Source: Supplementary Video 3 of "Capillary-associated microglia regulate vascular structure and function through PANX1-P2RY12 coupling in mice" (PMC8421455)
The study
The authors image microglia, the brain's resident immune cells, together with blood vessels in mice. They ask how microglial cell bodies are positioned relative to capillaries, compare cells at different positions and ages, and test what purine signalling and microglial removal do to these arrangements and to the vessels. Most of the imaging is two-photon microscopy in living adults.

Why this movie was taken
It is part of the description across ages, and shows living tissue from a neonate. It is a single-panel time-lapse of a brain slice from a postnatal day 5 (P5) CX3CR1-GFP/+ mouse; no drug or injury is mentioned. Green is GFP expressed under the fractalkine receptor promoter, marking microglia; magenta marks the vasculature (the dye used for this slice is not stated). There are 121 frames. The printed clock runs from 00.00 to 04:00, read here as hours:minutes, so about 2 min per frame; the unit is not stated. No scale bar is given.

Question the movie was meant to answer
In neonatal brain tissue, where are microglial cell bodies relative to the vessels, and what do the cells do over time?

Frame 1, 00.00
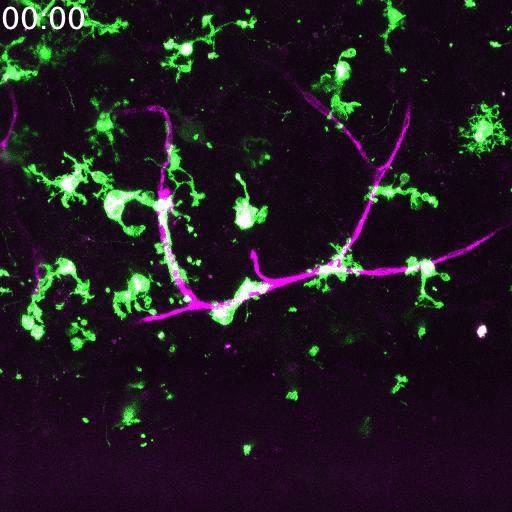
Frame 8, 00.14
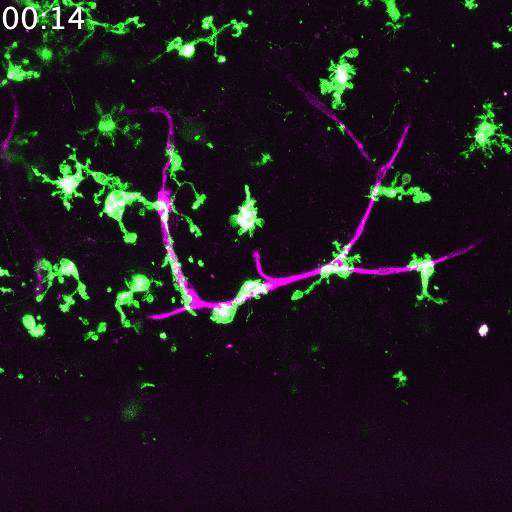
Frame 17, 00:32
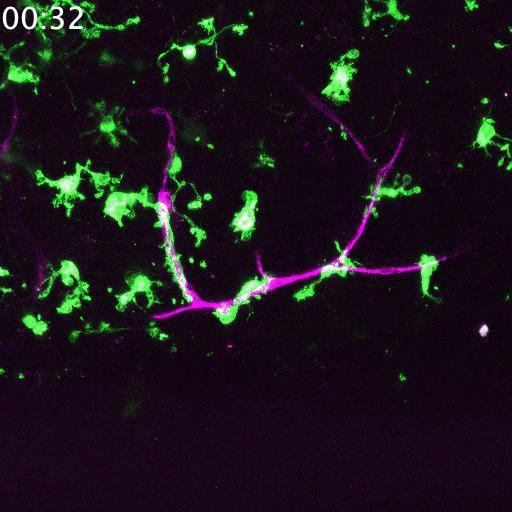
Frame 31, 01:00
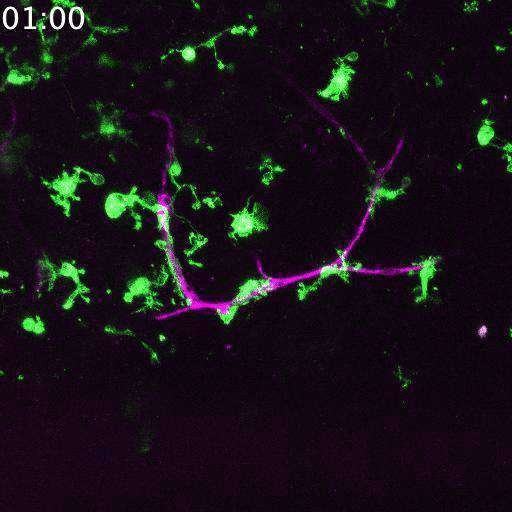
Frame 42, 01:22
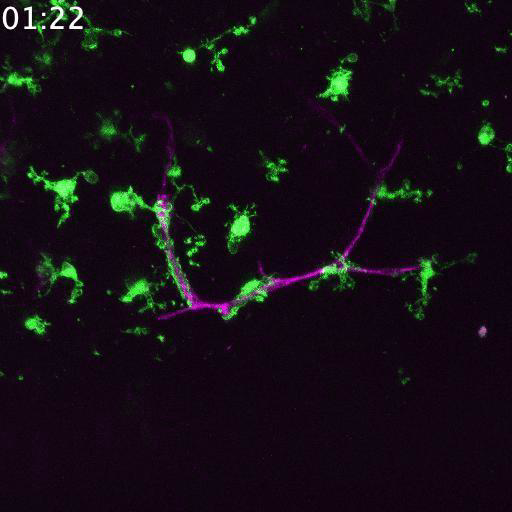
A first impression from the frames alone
A parenchymal soma moves onto a capillary and then along a wall stretch already covered by GFP. Seen: the sheath covers this stretch from the first frame, about 80 min before the soma starts to move. The soma comes inward in bursts (about 01:16-01:38, 01:50-01:56), lies astride the wall by 02:42, and glides toward the junction at 03:08-03:26, into the stretch the sheath covered. Inference: the cell may lay down a long vascular process first and bring its body after it, so perivascular position could be set hours before the soma arrives. Burst movement fits anchored somal translocation, but neither adhesion nor force is reported. Whether the sheath belongs to this cell is not proven.

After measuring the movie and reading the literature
Newborn brain immune cell slides into green sleeve
In one slice of newborn mouse brain, one immune-cell body moved onto a capillary and slid along a stretch of wall that a green sleeve, probably but not provably part of the same cell, had covered since filming began.

The tests that would settle this were not possible here: ownership of the sleeve needs more than one colour and depth, and prediction needs many moves. There is one event, in one cell, in one movie. The only partial check on prediction went against it: of three capillary cells with processes along a vessel, two did not move their bodies after them.

What is seen is clear. At the start a large GFP cell lies beside the left capillary, joined by a thick stalk to a green sleeve that already covers the wall almost to the junction. For about 70 minutes the soma stays put. It then drifts inward, is lastingly displaced by 01:18, lies over the vessel axis by 02:42, glides about 40 px down the wall and stops near 03:40. Net travel is 76 px. Six steady reference cells moved at most 14 px; one other cell may have moved 29 px. The path lies inside the stretch that was green from frame 1, and the far end of the sleeve does not advance. The first reader's separate inward bursts are not supported: the record shows an approach, a slow period and one glide.

The sleeve probably, but not provably, belongs to this cell. The stalk is thick, soma and sleeve are joined in all seven early frames sampled, and the least saturated frames show a hollow sleeve. Against this, the connection test is lenient and also includes a neighbouring bulb in three of those frames. That bulb later merges with the complex. A thickening at the sleeve's top before the move, and a compact body there afterwards, could be a second cell. I put common ownership at about 65%.

That the cell built the sleeve first, that the sleeve guided the body, and how the body was moved are untested. Slicing itself may have driven the movement.

The other films, a depth stack, a 3D model and an adult injury clip, cannot test it. The paper reports "hop on" and sliding in adults over weeks and cites this film only for the presence of such cells at P5. Supplementary Fig. 4c is this field at about frame 60, and its arrow labels this cell capillary-associated while it is in transit.

The nearest opened work is the source paper's own adult result; zebrafish precursors migrating along eye vessels come next. What is left as new is the order of events in one neonatal cell. The cited neonatal juxtavascular papers were not retrieved and may already contain it. I rate this a new example of a known kind.

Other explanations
(1) A second GFP cell owns the sheath and the mobile soma crawls over it: about 27%; this includes a perivascular macrophage, as no marker was imaged in this slice. FOR: a bulb (radius about 5-6 px) at (177,161) has thin branches reaching the sheath top, descends to about (180,190) by frame 68 and merges by about frame 84; a body is present at the sheath top before (as a thickening) and after the soma passes. AGAINST: the bulb's link is a thread, the ring looks hollow, and bulb-tipped processes are common in this field.
(2) The vessel is simply the easiest track and prior coverage is irrelevant. This competes with guidance, not with ownership, and is not excluded. FOR: 2 of 3 capillary cells with processes along a vessel did not follow them; the right-hand cell laid one at about frames 80-90 and withdrew it (net 10 px), and the right-branch cell has processes there from about frame 55 (net 2 px). AGAINST as a fair test: those processes were shorter or briefer.
(3) Slicing response rather than normal development: a rival cause, untested, compatible with the main explanation.
(4) Drift, focus or gain artefact, or another arrangement hidden by the projection: about 8% together. Movement began before the gain jump and reference cells stayed still.

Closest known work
Nearest opened: PMC8421455 (source; passages and Fig. 3). Same: parenchymal microglia reach a capillary and slide along it. Different: adult, sampled over days to weeks, no process-then-soma order. Left as new: 1 neonatal cell whose soma enters a stretch covered at least 65 min earlier, at 2-min sampling.
PMC8651297 (opened, passages): zebrafish microglial precursors migrate along eye vessels as scaffolds; no pre-existing sheath in the passages read.
PMC6925219 (opened, passages): adult mouse microglia migrate to vessels over days of LPS; at baseline, processes touched vessels but somata did not migrate to them.
PMC8341987 (opened, passages): adult day-to-day soma displacement, no vessel-process order.
PMC13365027 (opened, passages): mobile aged microglia in slices, not vessel-directed in the passages read.
PMC11208608, PMC11604457 (not opened, search abstracts only): microglial phenotype changes over hours in acute slices.
Not retrieved: the neonatal rat and early postnatal mouse "juxtavascular microglia" papers (source refs 47 and 24) and Eyo 2018 (cited). From memory they cover migration along vessels and soma translocation and may already hold this result; not tested.

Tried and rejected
Drift, focus and gain jump as the cause of movement: rejected. Discrete inward bursts: not supported. White overlap as proof of contact: rejected, green bleeds into red. A second soma in the sheath at (163,215): suspected from thickness peaks, weakened but not excluded by averaged frames showing a ring. Connectivity as proof of ownership: not accepted, the bulb joins the same object in 3 of 7 early frames. Coverage as a predictor of soma path: 2 of 3 capillary cells went against it. Two failed tracks discarded; the 29 px cell was not examined further. Scale: the 10 um bar in Supplementary Fig. 4c implies about 0.22 um/px and a soma about 5 um wide, which looks too small, so results stay in pixels. All analysis calls are used, so no further test could be run.

